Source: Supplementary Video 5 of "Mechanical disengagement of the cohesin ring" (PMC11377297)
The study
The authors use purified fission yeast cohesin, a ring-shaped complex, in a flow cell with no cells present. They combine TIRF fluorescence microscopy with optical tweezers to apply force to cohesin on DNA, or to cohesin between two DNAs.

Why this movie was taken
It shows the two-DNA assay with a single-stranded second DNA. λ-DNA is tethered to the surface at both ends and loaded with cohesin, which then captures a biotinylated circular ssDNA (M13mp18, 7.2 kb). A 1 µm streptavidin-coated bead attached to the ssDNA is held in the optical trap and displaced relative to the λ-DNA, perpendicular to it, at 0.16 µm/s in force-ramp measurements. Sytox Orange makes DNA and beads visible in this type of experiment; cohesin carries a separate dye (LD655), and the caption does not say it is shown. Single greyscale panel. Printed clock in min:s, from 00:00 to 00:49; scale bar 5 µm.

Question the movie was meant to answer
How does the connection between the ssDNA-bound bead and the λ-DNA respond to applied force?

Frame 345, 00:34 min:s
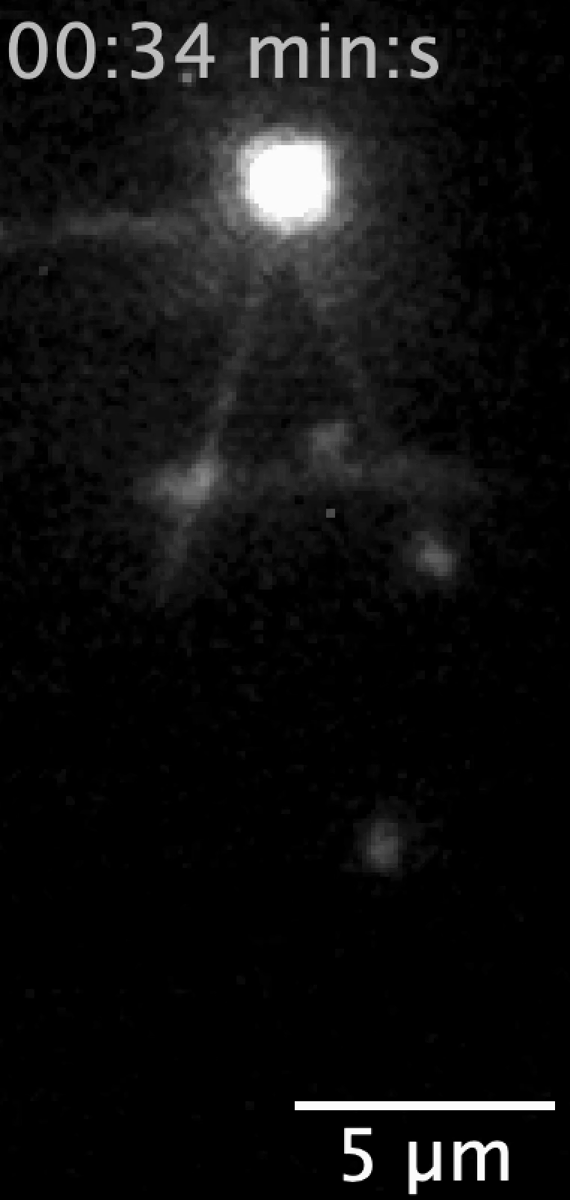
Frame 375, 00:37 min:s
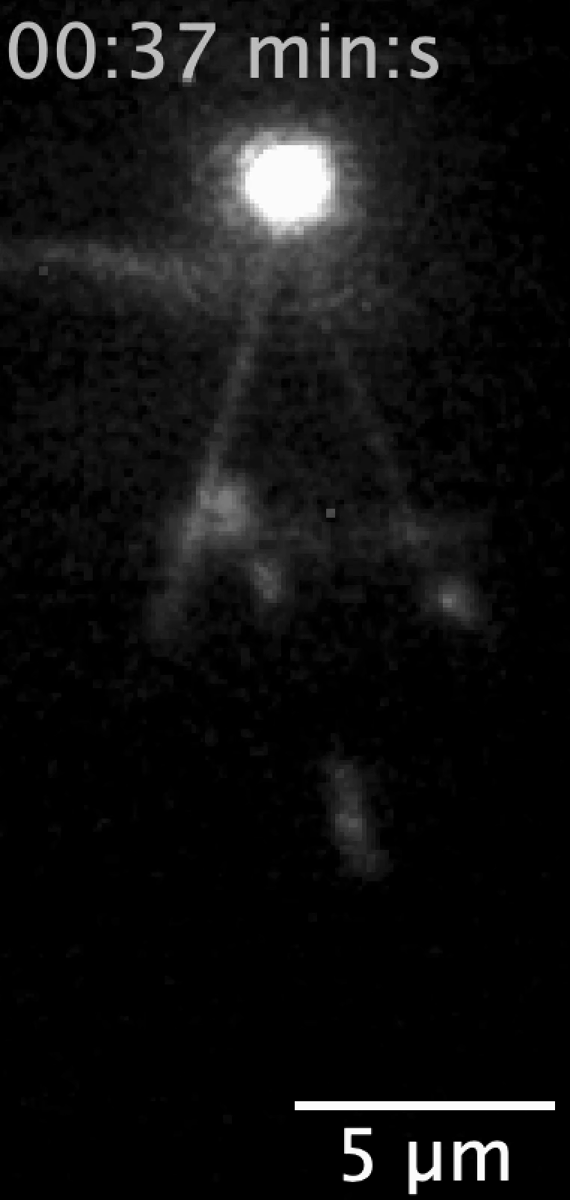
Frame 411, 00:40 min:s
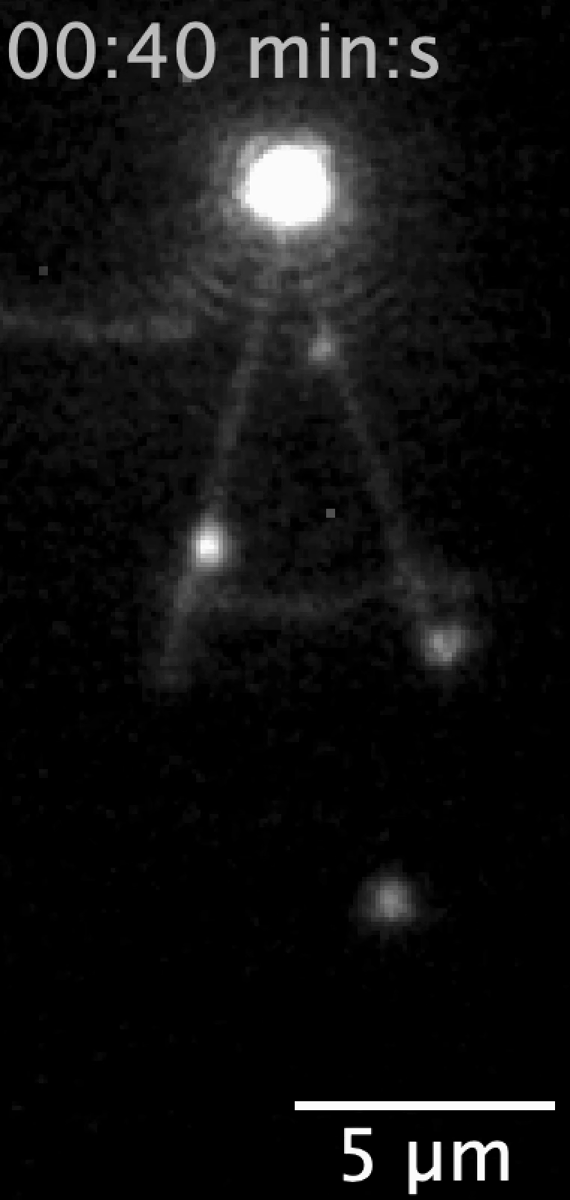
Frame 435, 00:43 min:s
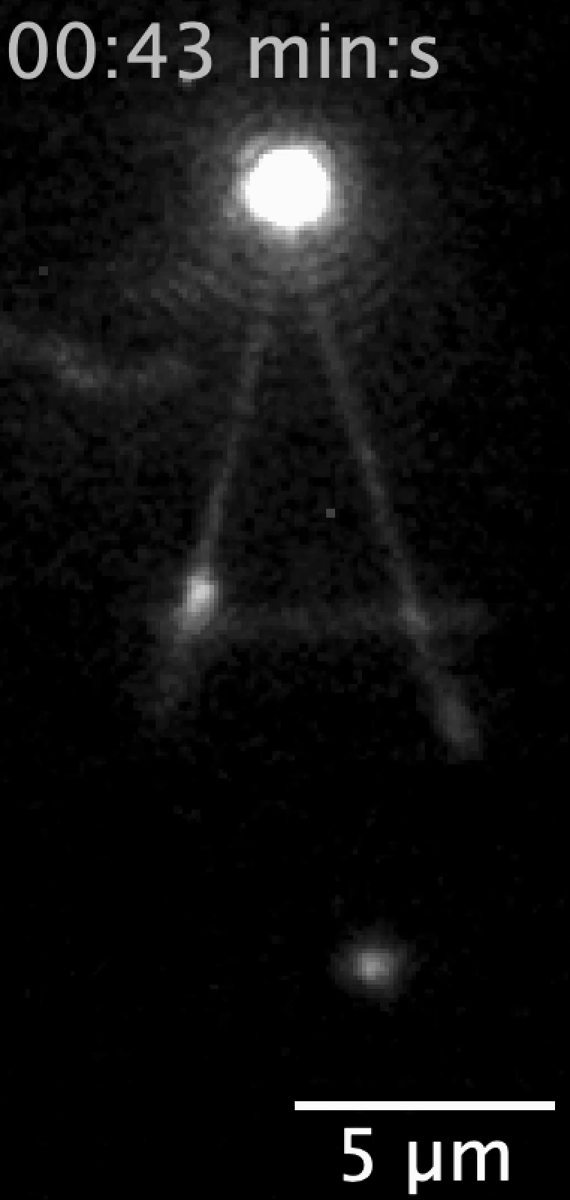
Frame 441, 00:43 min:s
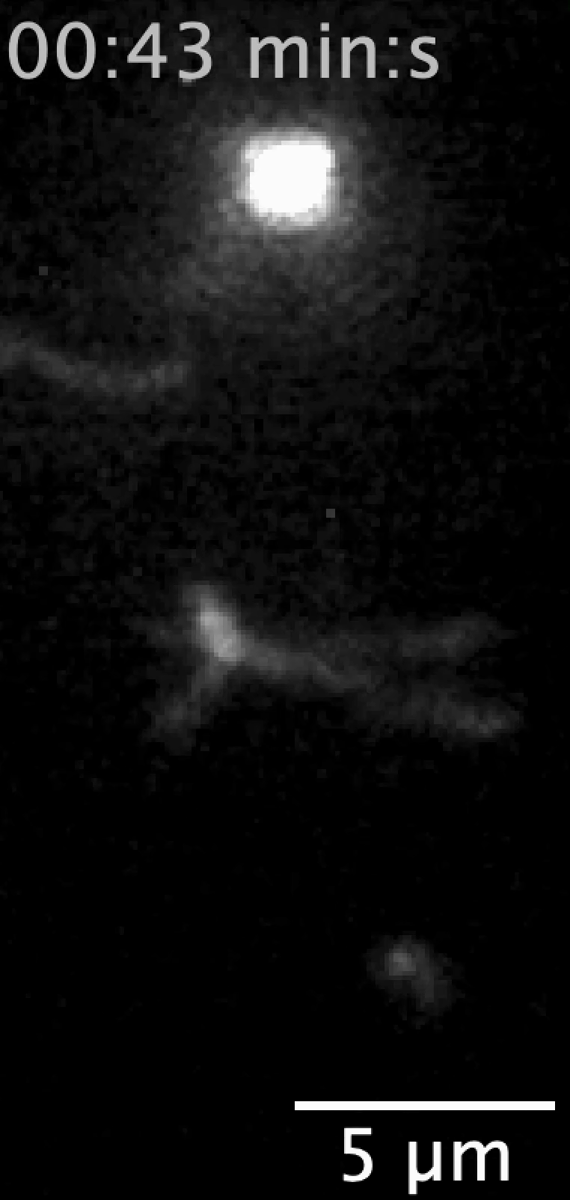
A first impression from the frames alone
Almost no extended ssDNA is visible between bead and junction, even at the highest load. Seen: in frames 424–435 the two straight arms extrapolate to a point about 0.4–0.5 µm from the bead centre, which is the surface of a 1 µm bead. A short narrow nub marks the bead's underside there in frames 424–435 and is gone at 441. Frame 411 is less certain, because the apex estimate depends on a spot lying on one arm. Known: ssDNA has a contour of roughly 0.6 nm per nucleotide, so half of a 7.2 kb circle should reach more than 1 µm under several pN. Inference: either the captured ssDNA is pinned to the bead at several biotins so that only a short loop is pulled, or the force is lower than the stretched λ-DNA suggests, or the λ-DNA is held on the bead without an ssDNA loop. This bears directly on what ruptured. The nub is probably the two arms merging below resolution.

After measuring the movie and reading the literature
Captured DNA barely stretches away from the bead
In the two published movies of a bead pulling on a second DNA held by cohesin, the long DNA stays within about 0.3 micrometres of the bead surface until rupture, so the second DNA acts as a very short tether; this could be because it carries many biotins and sticks to the bead at many points, which was not tested.

What is not tested comes first. The captured DNA is not visible, its bound biotins cannot be counted, and there is no movie of a bead without second DNA. What can be measured is where the pulled λ-DNA points.

It points at the bead. In 13 of 13 images from frames 364-436 the arms meet 0.80 µm or less from the bead centre; in the last five, 0.59-0.69 µm. With a 0.5 µm bead radius, 0.1-0.2 µm is left. Synthetic Vs at 1.0-2.1 µm were recovered to within 0.04 µm on average, so a micrometre-long tether would have been seen. The bead was loaded: it was displaced about 0.2 µm and sprang back at rupture. The nub needs no separate stalk.

Video 6, with a double-stranded second DNA, agrees in 9 of 9 late images (0.56-0.83 µm), with its own injection control. That counts against folded ssDNA as the cause.

Several measurements do not fit neatly. Two early images gave meaningless fits and were dropped. The distance in Video 5 may rise by about 0.2 µm with load (p = 0.16). Single-image upper limits reach 1.06-1.21 µm. Before frame 343 Video 6 gave 1.0-1.6 µm in several images, but the same frame changed from 1.63 to 0.64 µm between fits, and some arms are curved. Video 3 could not serve as a zero-tether control. The scale bar makes λ-DNA too long, which if wrong would shorten the gap.

The likely cause lies in the Methods: about one biotin per 120 bp, near 60 per circle, offered to streptavidin beads. Pinning at many points would leave a short free stretch. This is inference. Direct attachment of λ-DNA has the same geometry; untagged cohesin and the ATP and loader dependence of capture argue against it, but not for this bead specifically.

The paper draws one biotin and a long loop and models the full 7.2 kb to explain lower two-DNA rupture forces. For 2 of 41 measurements that length is largely absent; the others are unseen. The consequence is about 1 pN in my rerun and 0.8 pN in the authors' plot. Reviewer 1 already thought the stretching negligible. Rupture near 16-20 pN is unaffected.

So the first reader's observation holds and its first alternative, pinning, is best supported but untested. What remains new is a measured short tether in two movies and its mismatch with the model.

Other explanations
1. λ-DNA held on the bead directly, without a second-DNA loop. About 0.2. For: same geometry; I found no described bead control without second DNA in the passages searched. Against: this cohesin has no biotin tag; capture needs ATP and loader (1 of 151 and 0 of 236 λ-DNAs, versus 77 events on 203); single-cohesin bleaching on beads is reported. Those counts are for capture, not for this bead.

2. Low force or folded ssDNA. About 0.05. For: ssDNA is soft, and a small rise with load is not excluded. Against: bead displacement about 0.2 µm, 16 pN in the curve linked to this video, same gap with dsDNA.

3. Measurement artefact (glare, scale, curvature). About 0.05. For: apex is extrapolated through saturated glare; single-image bounds are wide. Against: injections; a scale error in the suspected direction shortens the gap.

4. Cohesin happened to sit beside the only bound biotin. About 0.05. Against: needs chance in both movies.

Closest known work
Nearest: PMC11377297 (source, opened). Same assay, same movies, and it states the label density. Left as new: the measured bead-to-apex distance in 2 movies, and its mismatch with the long second DNA in the paper's drawing and model.

PMC6881171 (opened in passages): cohesin bridges between λ-DNAs held at biotinylated ends; tether ends are defined, so no pinned second DNA.

PMC5786502 (opened in passages): biochemical second ssDNA capture; no tether length under force in the passages returned.

PMC4734302 (abstract only): DNA handles with defined end attachments. Multi-biotin pinning as a general attachment effect is my established-knowledge statement; no paper reporting it was found or opened.

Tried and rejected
Nub as an ssDNA stalk: not needed. Growth with load: Spearman 0.42, p = 0.16, unresolved. My earlier statement that Video 6's large early values come from lower load is withdrawn as a full explanation: bead position was similar at 332 and 343 (305.0 and 304.6 px) while the call-22 fit changed from 1.63 to 0.51 µm; the refit gives 0.64 and 0.58, pointing to fit instability, plus curved arms in 284, 296 and 325. Video 3 as zero-tether control: too noisy. Stage-speed tracking failed and is unused. One injection script crashed and one run returned nothing; both were redone. A wrong scale bar: left open.

